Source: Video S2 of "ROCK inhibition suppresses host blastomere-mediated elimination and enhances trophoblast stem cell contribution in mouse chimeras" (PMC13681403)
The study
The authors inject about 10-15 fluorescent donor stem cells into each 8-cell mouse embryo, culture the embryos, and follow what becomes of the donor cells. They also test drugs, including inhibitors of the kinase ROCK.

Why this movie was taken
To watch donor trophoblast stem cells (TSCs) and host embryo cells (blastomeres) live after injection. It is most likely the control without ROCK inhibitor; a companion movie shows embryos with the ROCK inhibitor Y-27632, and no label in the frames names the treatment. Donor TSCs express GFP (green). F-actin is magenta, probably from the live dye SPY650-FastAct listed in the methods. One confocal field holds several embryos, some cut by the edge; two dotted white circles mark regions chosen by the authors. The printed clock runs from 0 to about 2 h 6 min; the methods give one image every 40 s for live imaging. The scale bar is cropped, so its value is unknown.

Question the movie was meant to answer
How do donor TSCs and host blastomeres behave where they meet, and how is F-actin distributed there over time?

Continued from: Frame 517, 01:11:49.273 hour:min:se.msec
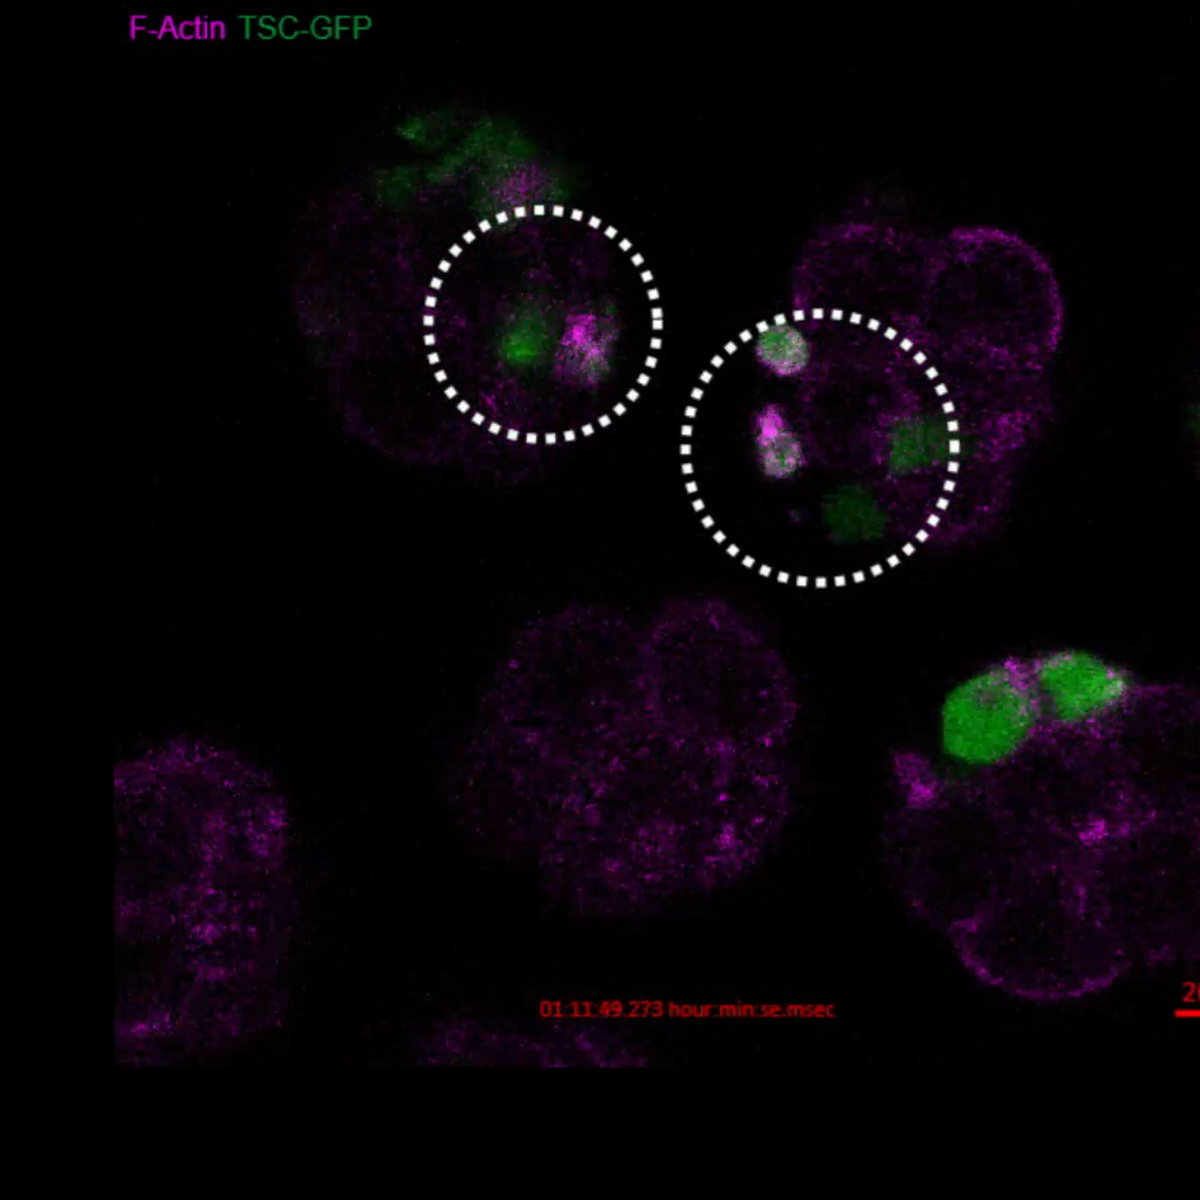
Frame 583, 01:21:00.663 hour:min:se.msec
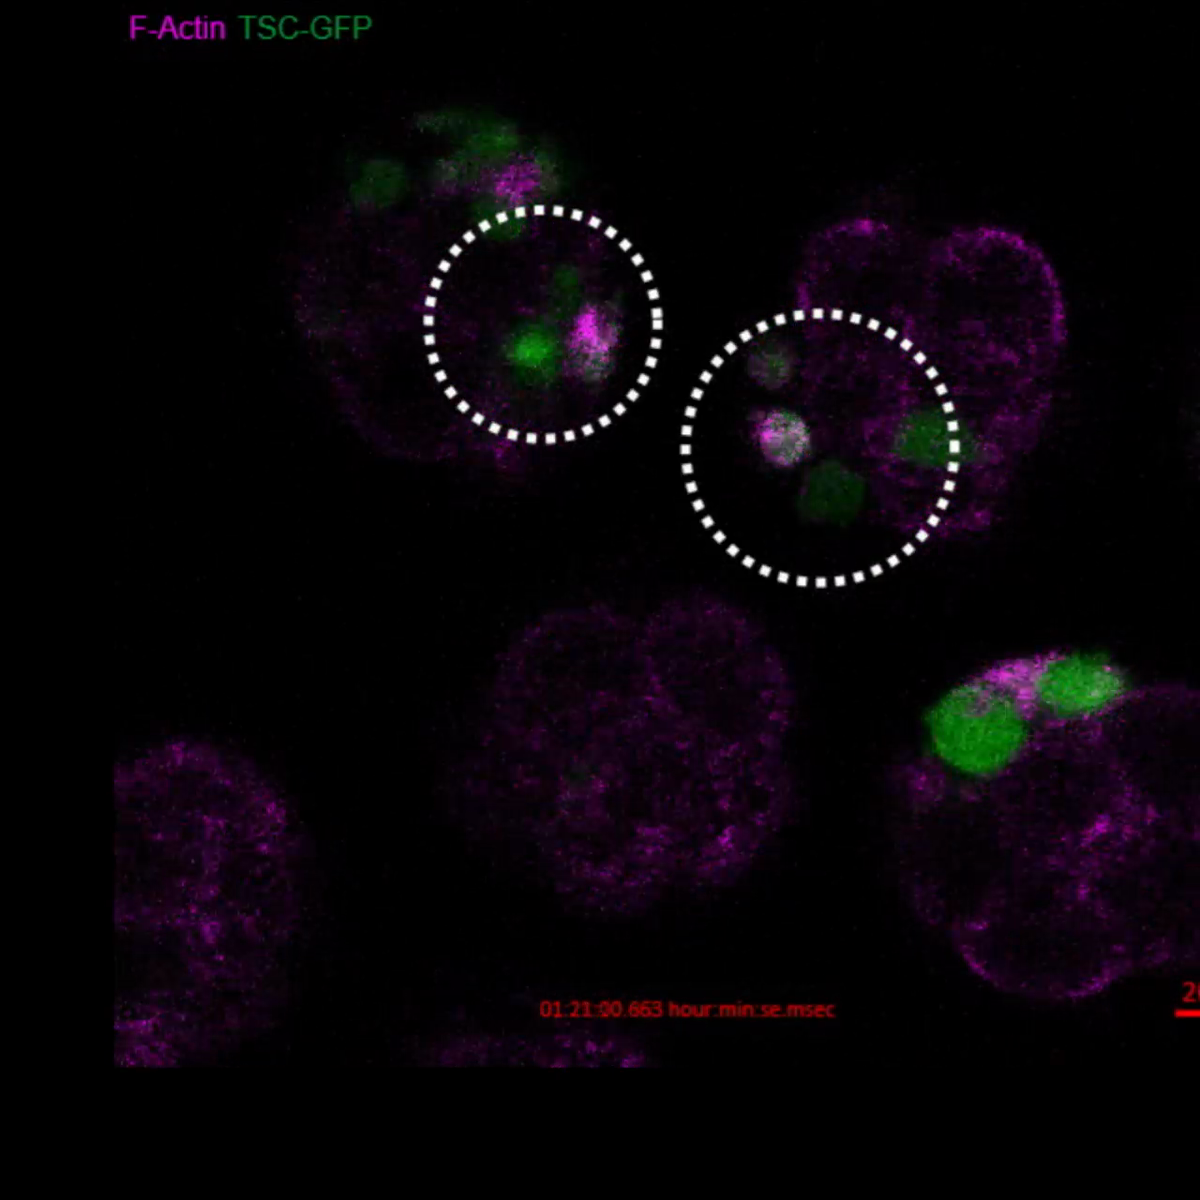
The lower donor TSC beside the second circled embryo reabsorbs its F-actin-rich knob. The neck widens and the knob tapers by about 1:16:00, then becomes a rim cap by 1:17:40. At 1:21:00 the cell is round, with a small F-actin patch left on the side away from the host. Cortical contraction pulling a bleb or protrusion back in would explain this sequence, though rotation of the cell could contribute. My suggestion that the knob was a fragment now looks less likely. The dim TSC below draws close to this cell without a visible F-actin-rich junction, while the upper donor dims from about 1:17:40, probably leaving the plane.

The donor between blastomeres is at its largest around 1:13 to 1:18, a blunt body tapering inward. Host F-actin flanks it but no brighter band forms around it, so it appears wedged in the cleft without a visible actin cup.

On the lower right embryo, the F-actin-rich wedge broadens into a cap bridging the two bright TSCs, and the inner one rounds up further. The cap could be contractile cortex or an actin-rich, GFP-poor cell between them. In the first region, the long-lived F-actin focus persists beyond 80 min. Most hosts remain lobed.

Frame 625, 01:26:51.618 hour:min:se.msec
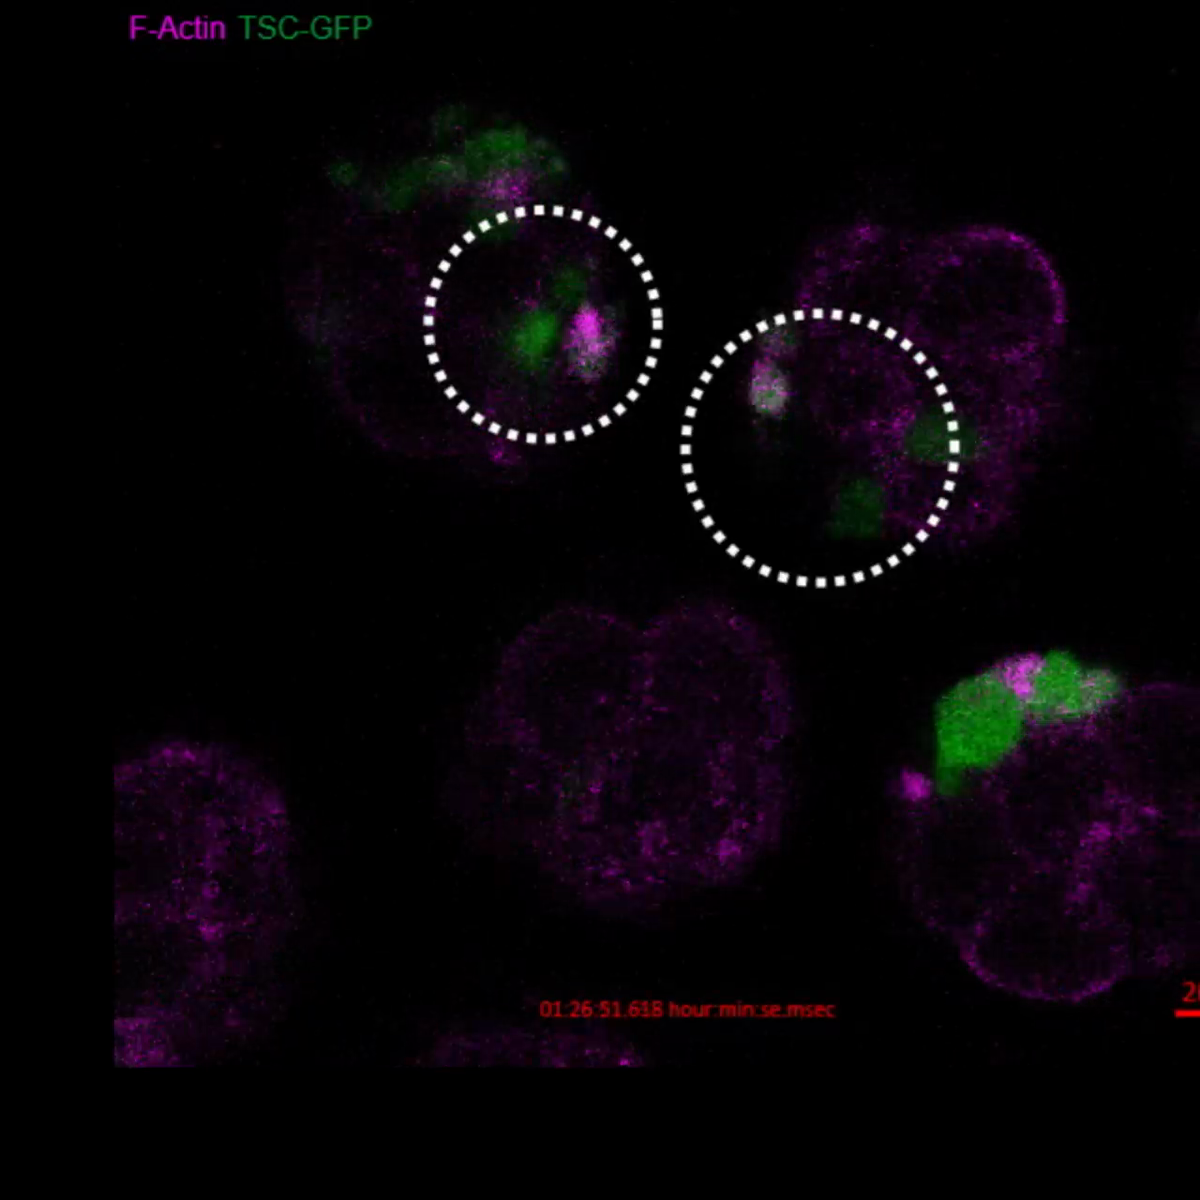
The paired donor TSCs beside the second circled embryo come back together, so their earlier separation was not final. The lower donor stays in place until about 1:23:31, then moves toward its partner; they touch or nearly touch by 1:25:11, and it is elongated by 1:26:51. Its F-actin patch stays mostly away from the host until 1:24:21, then becomes less lopsided. TSC-TSC adhesion probably draws or holds them together, although rolling on the embryo could bring them side by side.

The dim TSC below leaves the lower donor but shows a link the other way: from 1:25:11 a thin GFP-positive strand, well above host background, joins it to the donor wedged between blastomeres. Adhesion between two donors, or one donor stretched from the surface into the cleft, would explain this.

On the lower right embryo, the F-actin cap narrows to a compact wedge between the bright TSCs. The inner TSC then extends a tail along the host, while the nearby F-actin spot recondenses beside its tip. This could be a new protrusion, but the tail has retracted before. In the first region, the F-actin focus persists beyond 86 min. Most hosts remain lobed.

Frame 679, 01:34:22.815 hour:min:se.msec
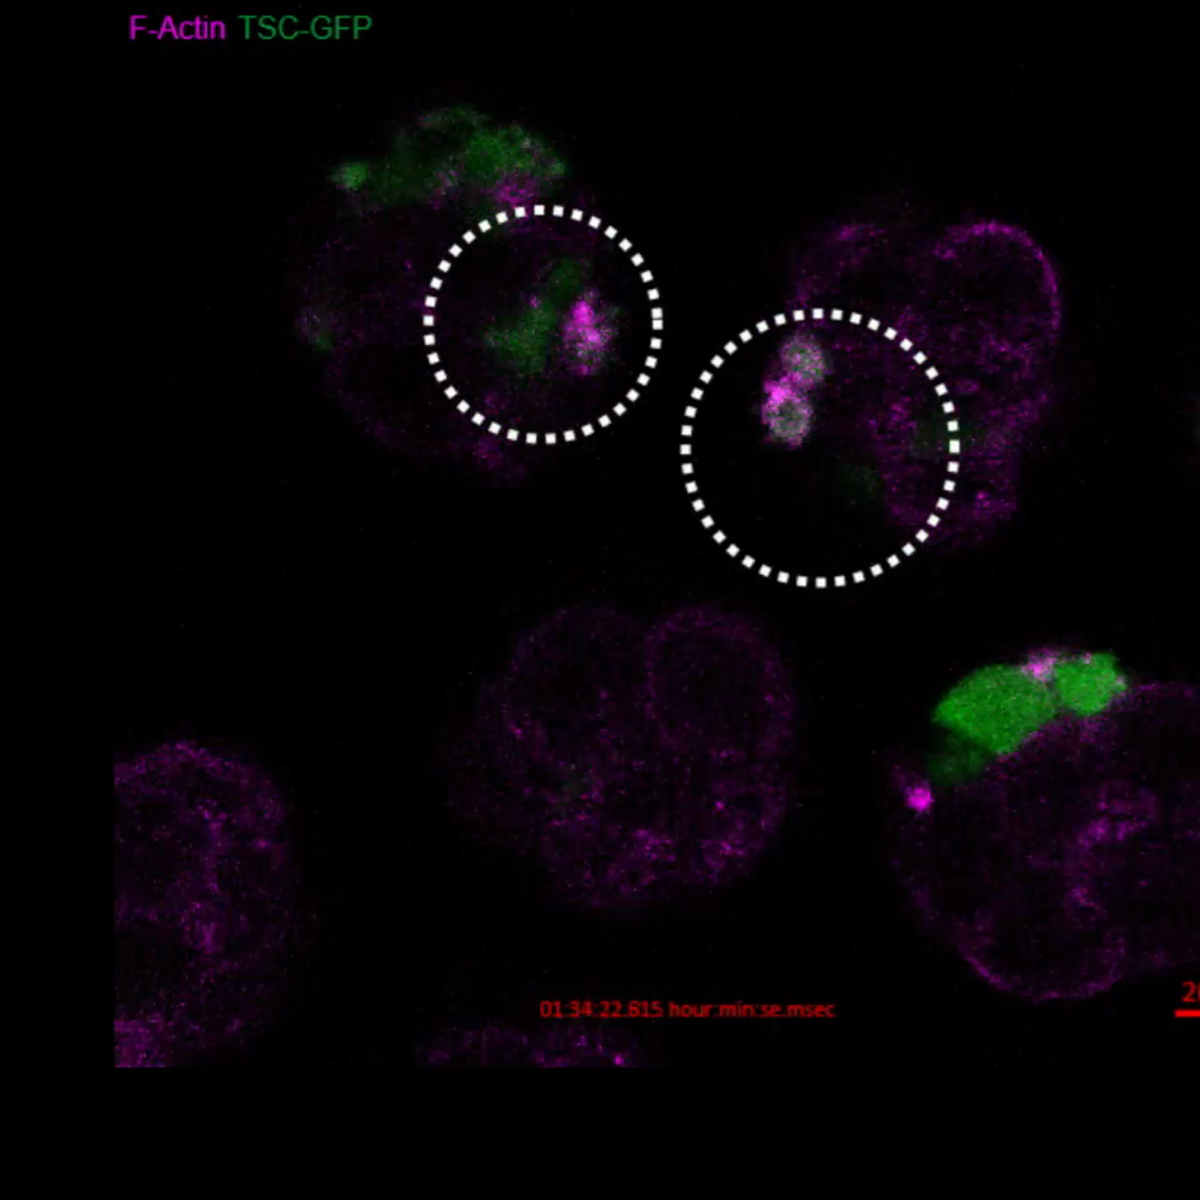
The paired donor TSCs beside the second circled embryo now hold together as a doublet. Both are sharply round by 1:29:21, and a compact F-actin patch lies where they meet, mainly on the side away from the host, and lasts to 1:34:22. Actin at the edge of a TSC-TSC junction would fit tension-limited adhesion, although a cortical cap left on the lower donor could look the same. The upper donor's brightening is probably movement into the plane. No comparable F-actin builds up toward the host. The donor between blastomeres shrinks to a dimmer triangle and its strand to the outer donor thins, either because the cleft closes on it or because the embryo turns.

On the lower right embryo, the inner TSC's tail proves temporary again: its ragged end rounds up by 1:32:42. The cell then elongates along the host as the F-actin wedge shrinks to the outer surface, letting the two bright TSCs meet beneath it. A dim TSC reappears at the inner end, so part of the earlier "tail" may have been this neighbour.

In the first region, the F-actin focus persists beyond 94 min. Its GFP-bright neighbour dims late and starts to taper on the side toward the embryo's interior.

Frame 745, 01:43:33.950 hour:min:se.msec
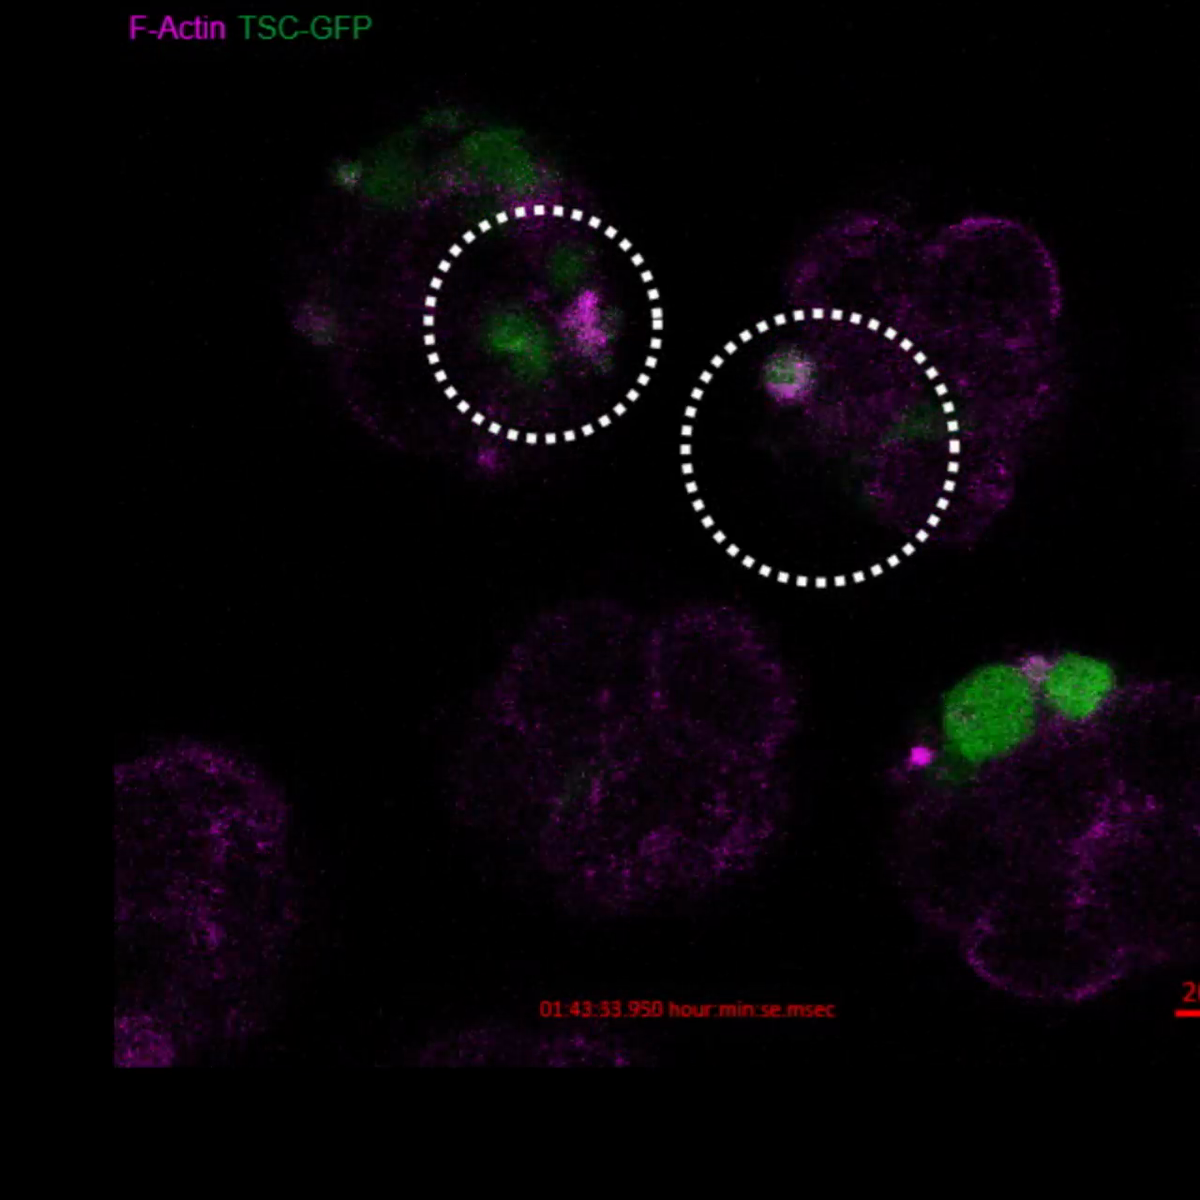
In the first circled region, the GFP-bright TSC beside the F-actin focus sends a narrow tongue toward the embryo's interior. The tongue sharpens by about 1:36, and the cell stays drawn out along that axis to 1:43:33, all within the host outline. It could be pushing between or into blastomeres, though tilting through the plane is possible. No F-actin-rich cup is visible at its tip. The focus lasts past 103 min.

The doublet beside the second circled embryo no longer shows as one. Its lower member loses GFP before its F-actin patch, and both are gone by 1:36:52 while the upper cell stays round. Host cortex appears nearer this cell at the same time, so the embryo probably turned and carried the partner out of the plane. My claim that the pair now held together was too firm. Late F-actin on the remaining cell's lower side could mark a hidden junction or a cortical cap. The donor between blastomeres is now a tapered streak, as if following the cleft.

On the lower right embryo, the inner TSC's ragged inner edge at 1:41:53 smooths into an oval by 1:43:33, as if small blebs were pulled in. A narrow gap separates it from the outer TSC beneath the F-actin wedge. The nearby F-actin spot jumps toward it in under 2 min, suggesting a loosely held fragment or polar body. Most hosts remain lobed.

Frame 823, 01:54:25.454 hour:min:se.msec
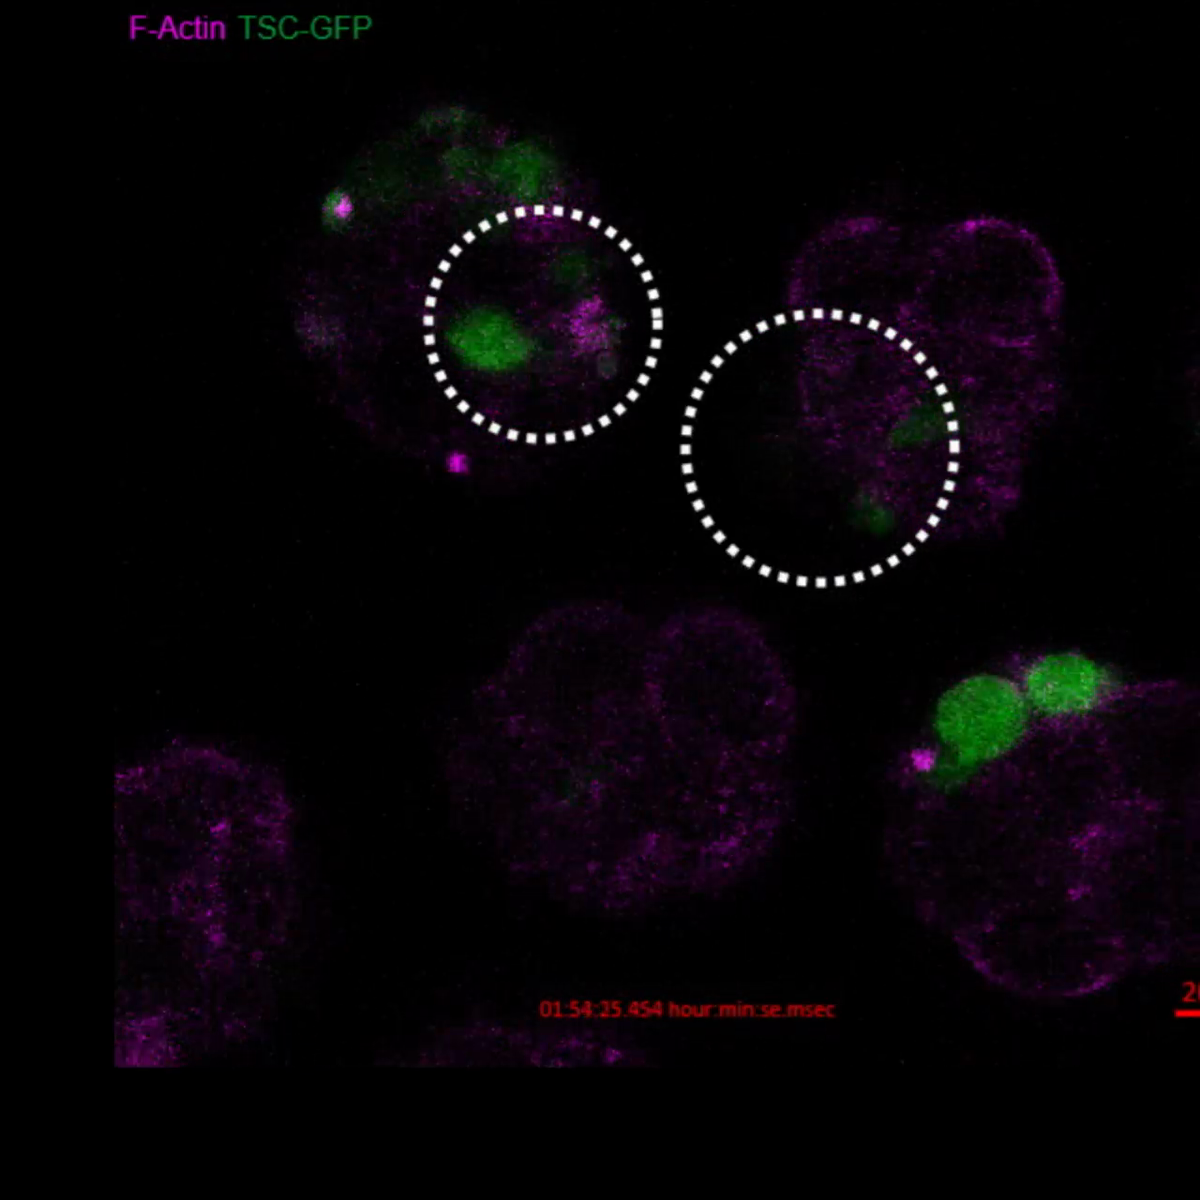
In the first circled region, the GFP-bright TSC passes from a tongue to a rounded body deeper within the host outline. Its in-plane profile grows about 2.6-fold between 1:43:33 and 1:53:34 while its centre shifts inward by almost half its final diameter. A tail still points back toward the F-actin focus at 1:48 to 1:52, then nearly disappears. A narrow advance followed by rounding beyond it is what entry into a blastomere or a tight cleft would look like, by host engulfment or by the donor pushing in as in entosis. Turning into the plane could also enlarge the profile, and no F-actin-rich cup appears around it. The focus lasts past 114 min but is now dimmer and more diffuse, so it may be dispersing or tilting out of the plane.

Beside the second embryo, the remaining round TSC loses most of its GFP by 1:46:54. A faint F-actin patch lingers and appears over the host at 1:50:14, then is gone, while host cortex appears nearby; the donor probably rolled over or under the embryo. The GFP wedge between blastomeres persists, with less F-actin inside than around it, as expected of a donor in the cleft.

On the lower right embryo, the inner TSC elongates along the host near 1:50–1:52, then rounds again. The two bright TSCs now meet at a narrow contact as the F-actin wedge fades. Most hosts remain lobed.

